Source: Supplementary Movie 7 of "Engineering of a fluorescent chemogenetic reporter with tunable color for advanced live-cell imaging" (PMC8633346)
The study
The authors engineer pFAST, a small protein tag that is not fluorescent by itself but forms a fluorescent complex when it binds, non-covalently, an added small molecule (a fluorogenic chromophore). They test it in cultured cells and chicken embryos.

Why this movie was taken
It is part of the tests of whether labelling can be reversed in a multicellular tissue. Neural tubes of chicken embryos were electroporated at embryonic day 2 with H2B-pFAST and H2B-mRFP (both on histone H2B), dissected 24 h later, labelled with 1 µM HMBR for 40 min and washed with PBS. Three columns, three conditions: wash only, HBIR-3M at 1 µM, and HBIR-3M at 10 µM. HBIR-3M is another chromophore, tested as a competitor for the tag. Top row (green): H2B-pFAST with HMBR. Bottom row (white): H2B-mRFP, the electroporation reporter, which does not need a chromophore. Spinning-disk confocal; printed clock from 0 to 98 min over 50 frames, so about 2 min apart. Scale not known.

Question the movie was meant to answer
How does the pFAST signal in the tissue behave over time in each of the three conditions, compared with the mRFP signal?

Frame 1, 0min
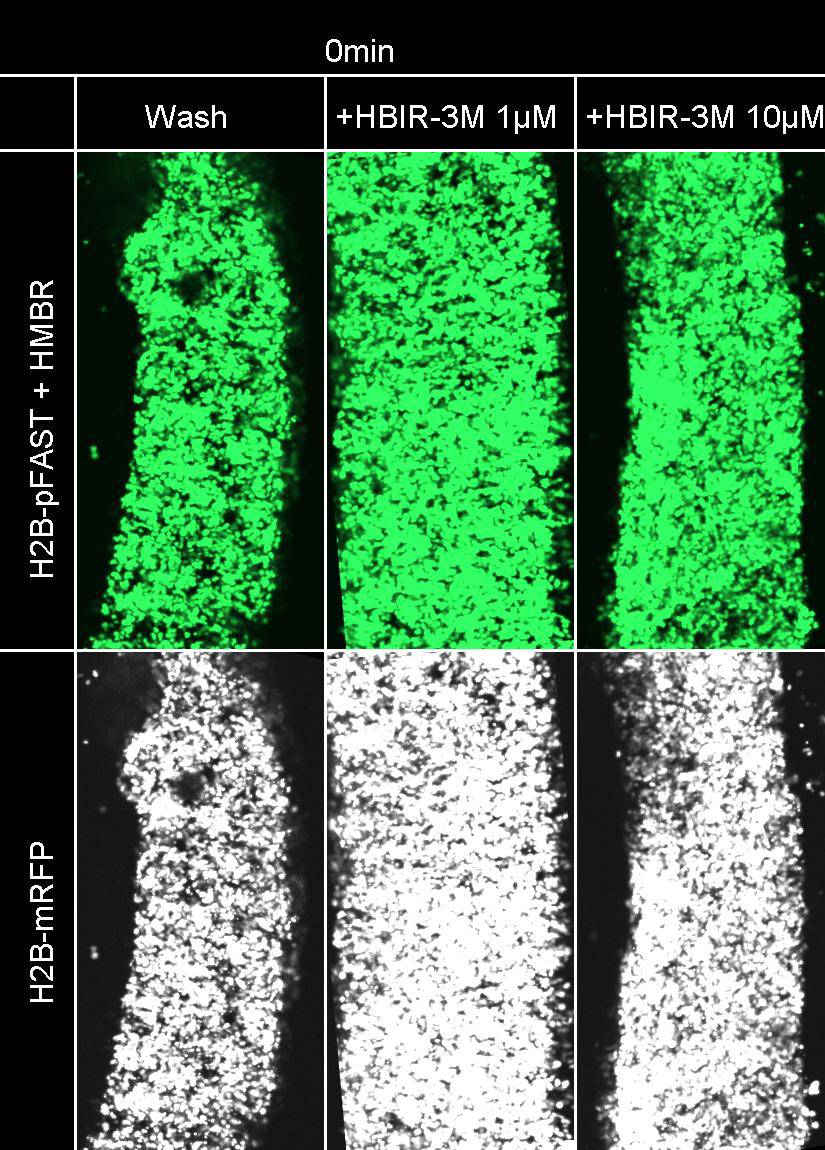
The tissue is a dissected chicken neural tube, a pseudostratified epithelium of tightly packed, elongated progenitors whose nuclei sit at different depths. Many of these cells took up the electroporated plasmids and now carry two histone fusions on their chromatin. H2B-mRFP fluoresces on its own once its chromophore has matured, so it reports where expressing nuclei are. H2B-pFAST lights up only while HMBR sits in its pocket, so its signal reports how much tag is occupied by HMBR. Binding is non-covalent but tight, about 3 nM for pFAST in other work [PMC13624302], so HMBR leaves and readily rebinds. Washing lowers the free dye, but molecules released deep in tissue must diffuse out past many other tags that can recapture them. HBIR-3M, a non-fluorescent ligand of pFAST [PMC12831133], should block that rebinding by taking emptied pockets, and more of it should compete better.

At 0 min the tag is still well loaded in all three explants: densely packed nuclei shine with pFAST–HMBR, in nearly the same pattern as mRFP, including the same sparse patches, so HMBR has reached the expressing nuclei across the imaged tissue. Roughly a quarter to a third of the tissue is saturated in pFAST, so small losses could be hidden in the brightest nuclei but not in the dimmer ones, and brightness cannot be compared strictly between explants.

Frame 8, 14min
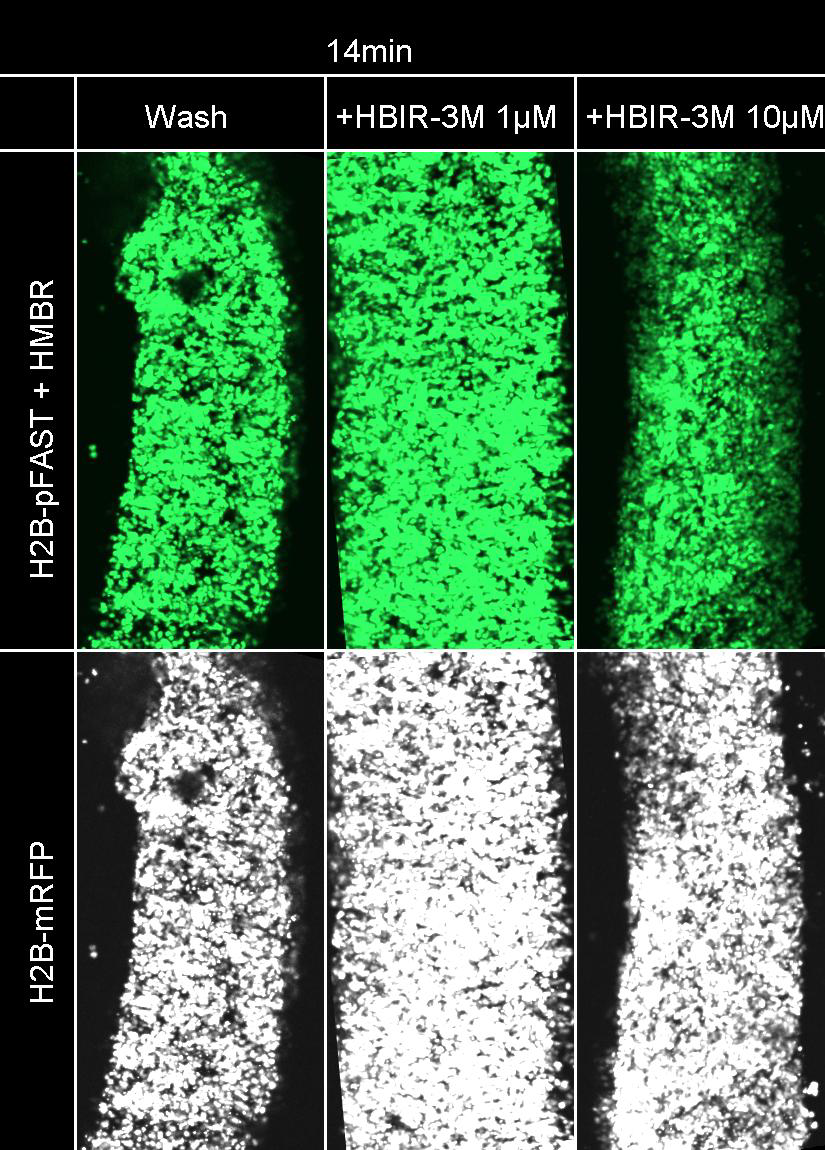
In the 10 µM HBIR-3M explant, H2B-pFAST is now losing its HMBR. Occupancy is steady for about 6 min, then the isolated cells or fragments beside the tissue fall to half between about 8 and 12 min and are nearly dark by 14 min. The flanks follow, one of them leading with about a third of its signal left at 14 min, while the core still keeps most of its own. mRFP holds in these same places, so the histone-labelled nuclei are still there and in focus; what has changed is the tag's occupancy. The edge-first order fits a competitor diffusing inward, occupying pockets as HMBR leaves and blocking its recapture, while displaced HMBR escapes most easily near the surface. The lag is shared by isolated cells, including dim unsaturated ones, which no tissue covers. It therefore probably reflects the time HBIR-3M takes to reach the explant through the medium more than penetration or hidden early losses.

Wash alone and 1 µM HBIR-3M show no clear loss yet. Stable signal in the wash explant also argues against bleaching, if illumination was matched, and suggests that rinsing alone leaves enough HMBR for continued rebinding.

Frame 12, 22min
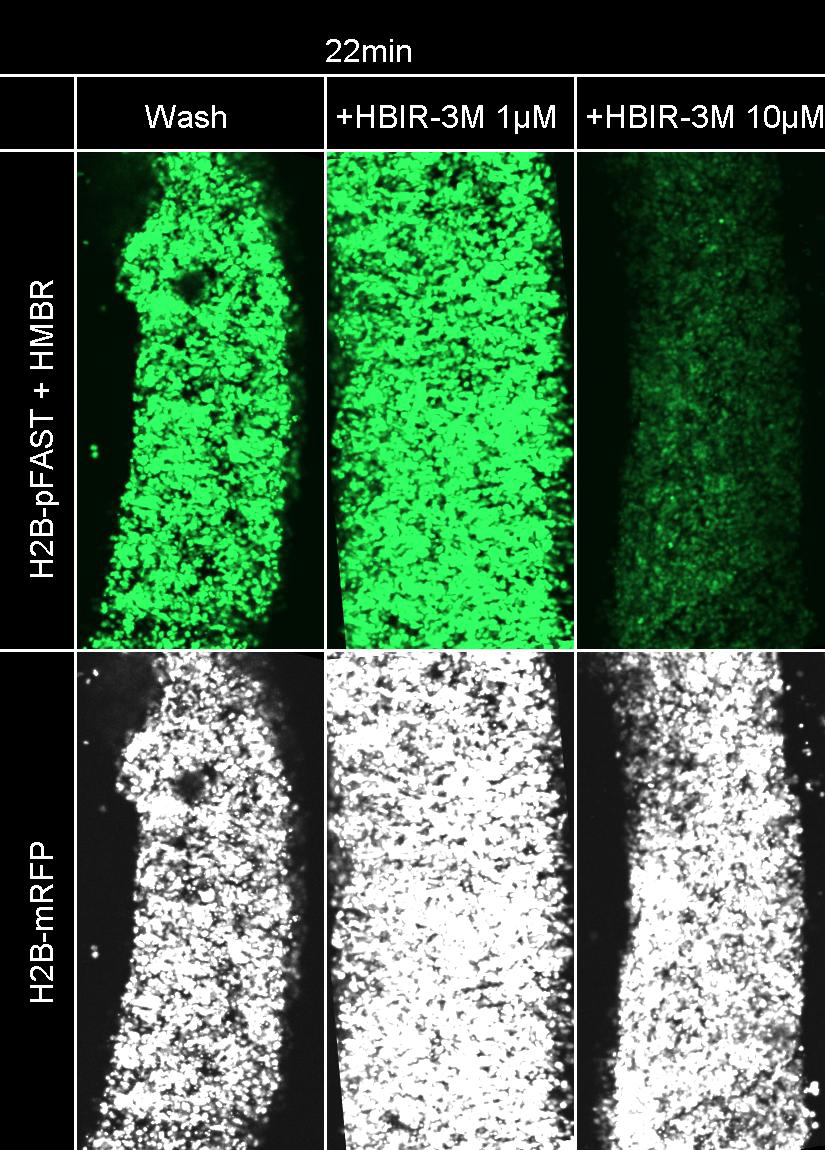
In the 10 µM HBIR-3M explant, competition has now reached the core of the neural tube, and most H2B-pFAST has probably exchanged HMBR for the competitor. The core nuclei, still well loaded at 14 min, fall to half by 18–20 min, and by 22 min only about a fifth of the starting signal is left across the tissue, slightly stronger in the middle and along one flank. The edge-to-core difference shrinks, as expected once HBIR-3M has spread through the tissue. FAST-type tags exchange dyes within seconds in cultured cells [PMC5618792], and HeLa cells of this study lose most of their pFAST–HMBR signal within about 10 s of 10 µM HBIR-3M arriving, so a decline over minutes probably reflects competitor entry and HMBR escape rather than unbinding itself. The same nuclei keep their mRFP, which argues against cell loss or focus drift.

With 1 µM HBIR-3M, loss is just beginning: nuclei along one flank have dimmed slightly, by about a tenth, since about 16–20 min, while the core stays bright. Densely expressed tag may bind much of the incoming competitor. Washed tissue keeps its signal.

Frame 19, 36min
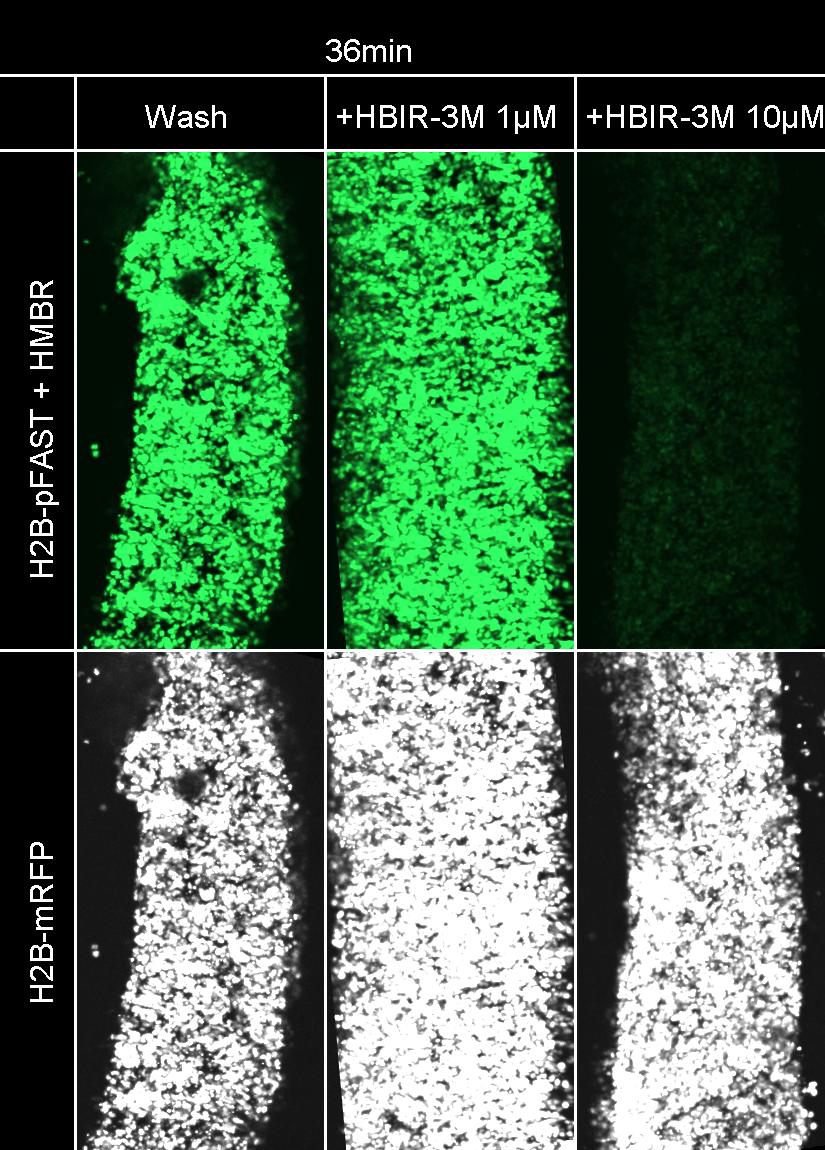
At 1 µM, HBIR-3M is now displacing HMBR clearly, and again from the outside in. The slight dimming that began along one flank by about 16–20 min deepens: pFAST nuclei there stand apart as separate spots, and by 36 min the outermost ones have lost up to about half their signal and the dark gaps between nuclei have widened inward. The other flank and the sparser end have lost less, and the core only about a twentieth. mRFP stays dense in the same places, so nuclei have not left. Seeing the same order at both doses supports inward diffusion of the competitor. In another neural tube explant of this study, a related dye added at 0.1 µM also lit loose cells and flanks well before the core. The later start fits a tenfold smaller supply, which abundant outer tags probably bind up before it reaches deeper nuclei.

At 10 µM, exchange is nearly complete: less than a tenth of the signal remains, and it now thins only slowly, perhaps as the last HMBR-bound tag, weak emission from the HBIR-3M complex or background. The washed explant keeps its pFAST signal, so competitor, not time or illumination, best explains these losses.

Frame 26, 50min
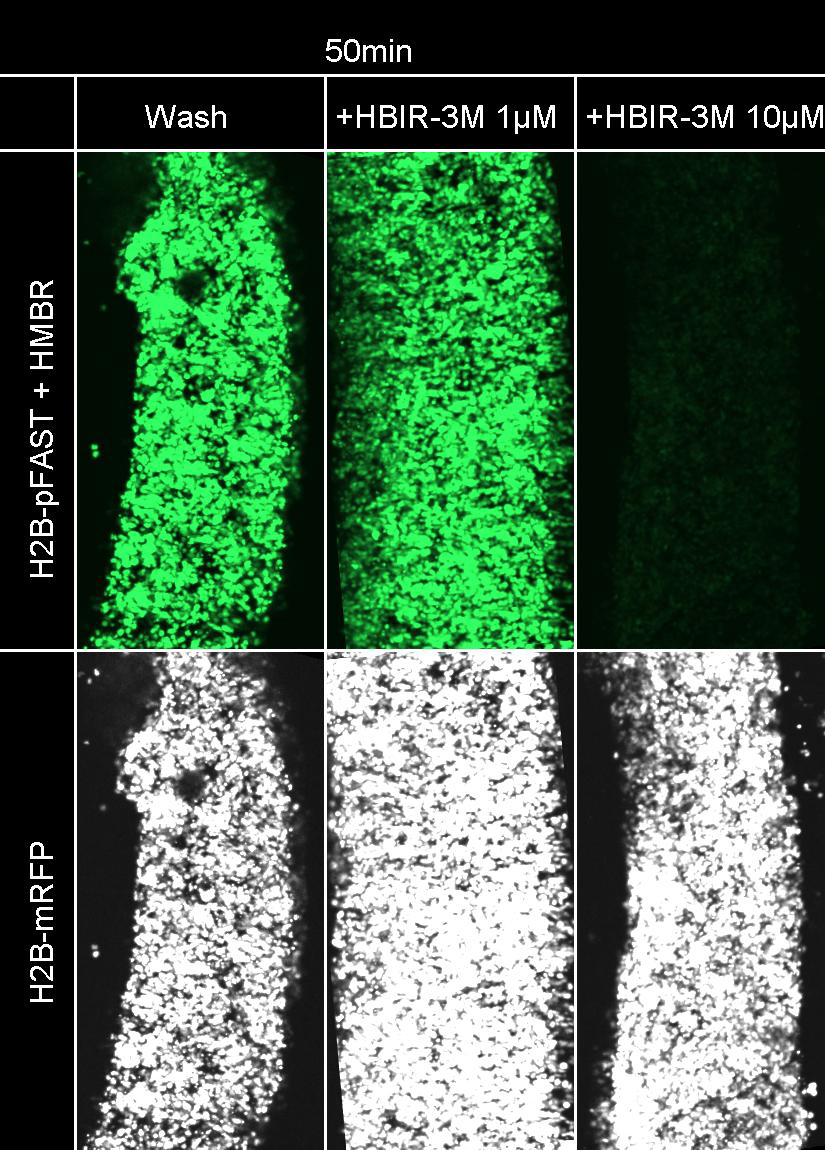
At 1 µM, HBIR-3M keeps displacing HMBR deeper into the neural tube, gradually and without a sudden drop. Nuclei along the leading flank keep a third to a half of their pFAST brightness, and the dim zone widens inward and spreads through the sparser end. The opposite flank has lost about a quarter along its rim. The core has started to follow: it is down by about a sixth, and roughly half of its once saturated area no longer is. mRFP is unchanged in the dimming nuclei, so tag occupancy is falling, not nuclear number. At 10 µM the core lost half its signal within about 12 min of the first losses in that explant; here it keeps more than four-fifths some 30 min after them, as expected if incoming competitor is scarce and outer tags bind much of it. The unevenness may reflect unequal access, or less tag per nucleus where mRFP is also patchier, letting loss emerge from saturation sooner.

At 10 µM the faint haze thins further, to about a twentieth of the starting signal, so some of it was probably remaining HMBR-bound tag. Washed tissue still shows no clear loss.

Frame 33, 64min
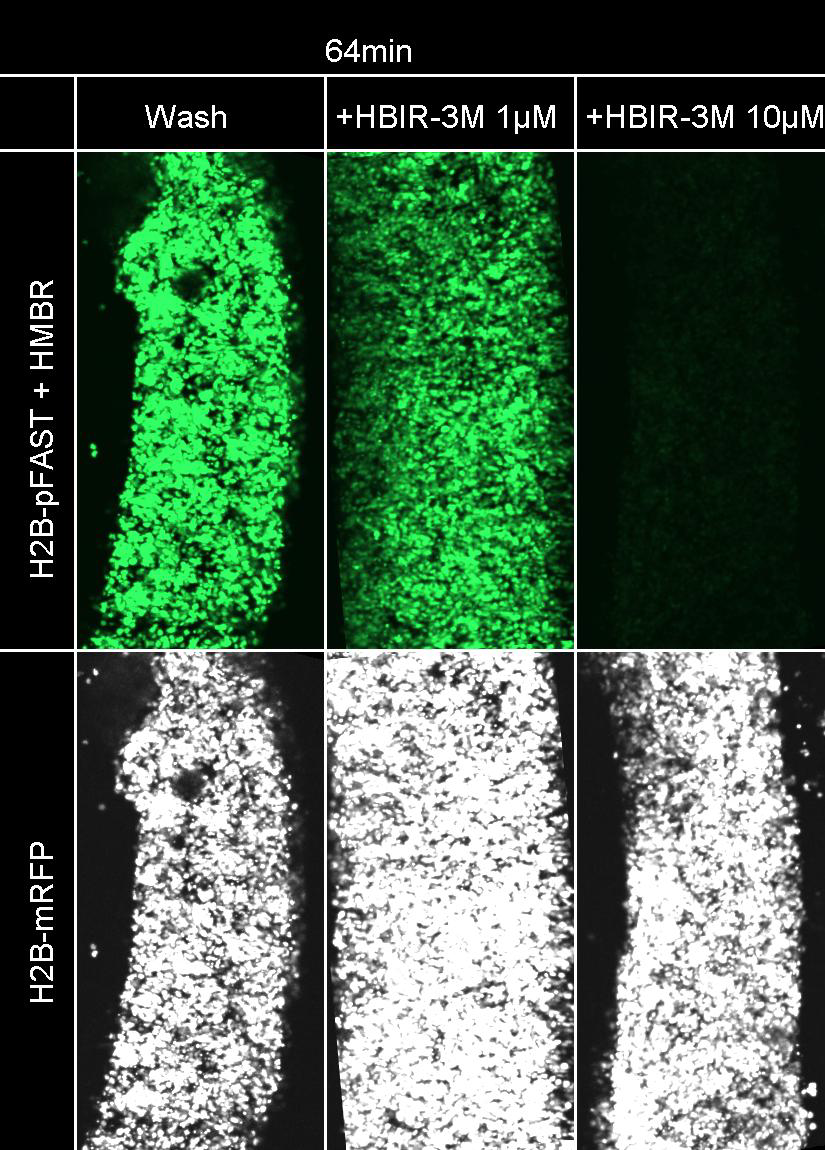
At 1 µM, displacement of HMBR is now well under way in the core of the neural tube. Core nuclei fall steadily to about two-thirds of their starting pFAST brightness, so that by 64 min only scattered nuclei, mostly in the core and toward the opposite flank, still look fully loaded. The leading flank and the sparser end remain dimmest. Along the leading flank only about a fifth to a third of the signal is left, so the outside-in gradient is as strong in proportion as at 50 min. As saturation lifts, neighbouring nuclei differ in brightness, probably because electroporated cells received different plasmid doses and carry different amounts of tag. mRFP stays dense in the same nuclei, so they are losing dye, not histone label.

The lower dose therefore outcompetes retained HMBR throughout the imaged tissue, only more slowly, though it may still settle at partial occupancy.

At 10 µM the residual haze is close to background, and washed tissue still shows no clear loss.

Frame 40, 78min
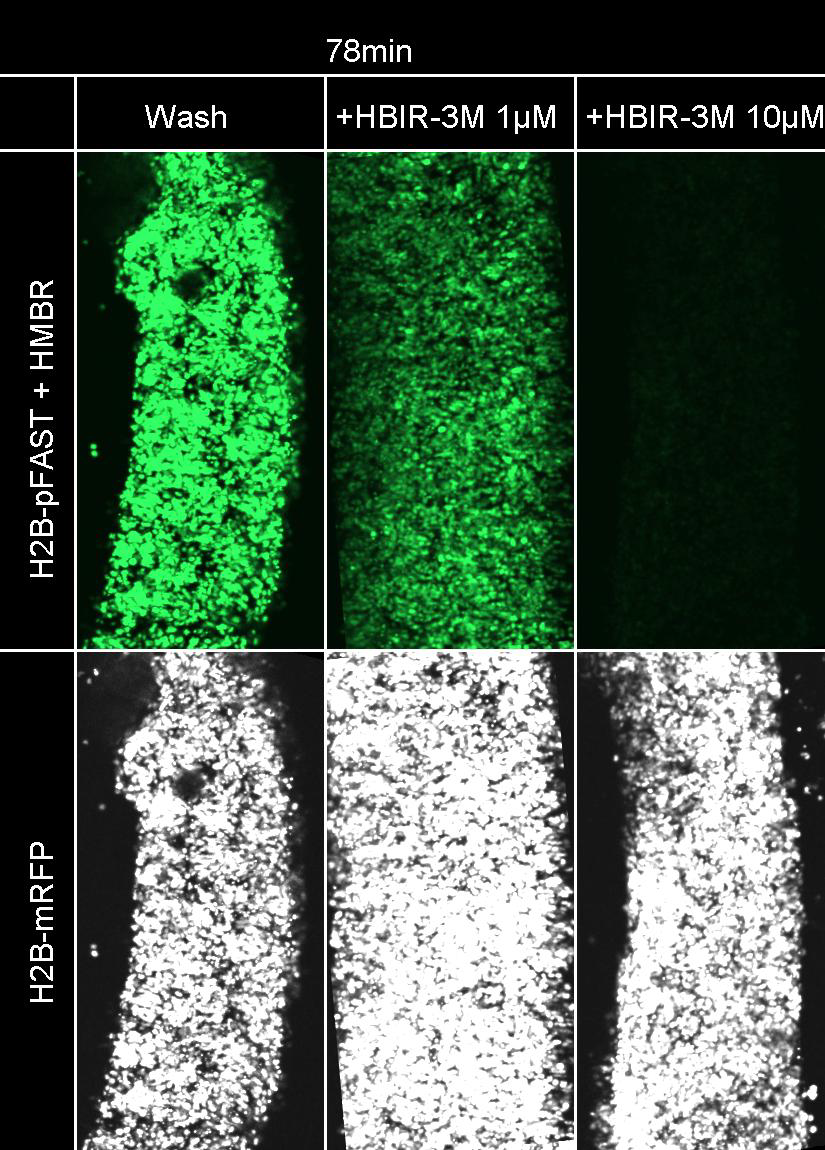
At 1 µM, HBIR-3M competition has become a tissue-wide, gradual decline rather than an advancing front. pFAST nuclei in core and flanks dim together from 64 to 78 min, with no sudden step, losing about 2% of the remaining signal per minute, and few still look fully loaded. The core loses at least as large a share as the leading flank. That flank therefore keeps its head start, with about half the core's share of signal left, but the front no longer moves. Competitor has therefore probably reached the whole imaged depth, and loss may now depend more on how far its local concentration has risen and how fast freed HMBR escapes. Bright nuclei persist beside dim ones, consistent with cell-to-cell differences in tag amount, although nuclei at different depths in the focal plane would look similar, and saturated mRFP cannot separate the two.

The signal is still falling, so no partial-occupancy plateau has appeared yet. mRFP holds in the same tissue. At 10 µM pFAST stays near background, and washed tissue keeps its signal, including in nuclei dim enough to show a loss.

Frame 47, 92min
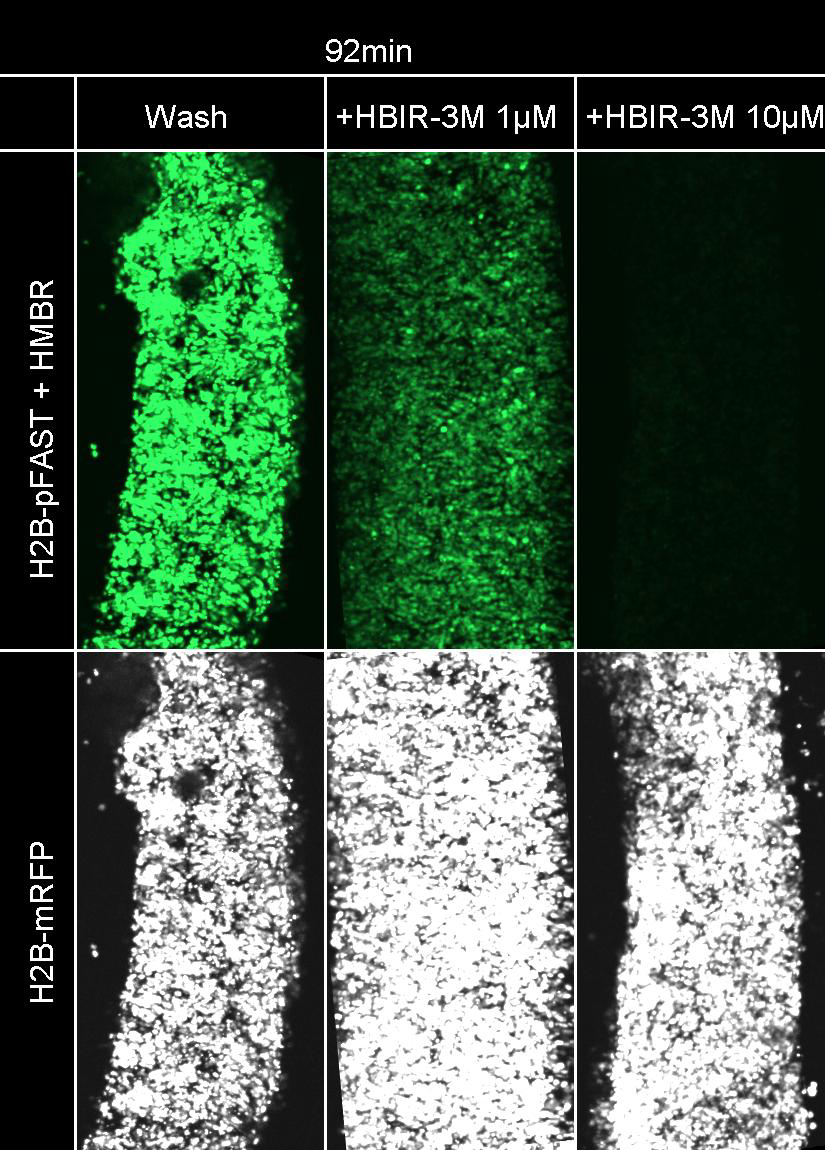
At 1 µM, HBIR-3M is still emptying HMBR from the tag across the whole imaged tissue, and the exchange remains incomplete. pFAST brightness falls without a step from 78 to 92 min, by about a fifth of what was left, nearly the same proportional rate as before. Most nuclei are now dim, and the bright ones are fewer, scattered through the core and toward the opposite flank. The leading flank and the sparser end stay dimmest, and the flank still holds only about half the core's share of its starting signal, so the original entry gradient persists in proportion.

The brightest nuclei largely keep their rank as they dim, which suggests a lasting difference such as tag amount or depth in the focal plane. Continued loss probably reflects released HMBR slowly leaving the tissue, which shifts competition further toward HBIR-3M. No plateau is evident, so full displacement at this dose remains possible.

mRFP is unchanged in the same tissue. At 10 µM pFAST stays near background, and washed tissue still shows no detectable loss from rinsing and imaging alone.

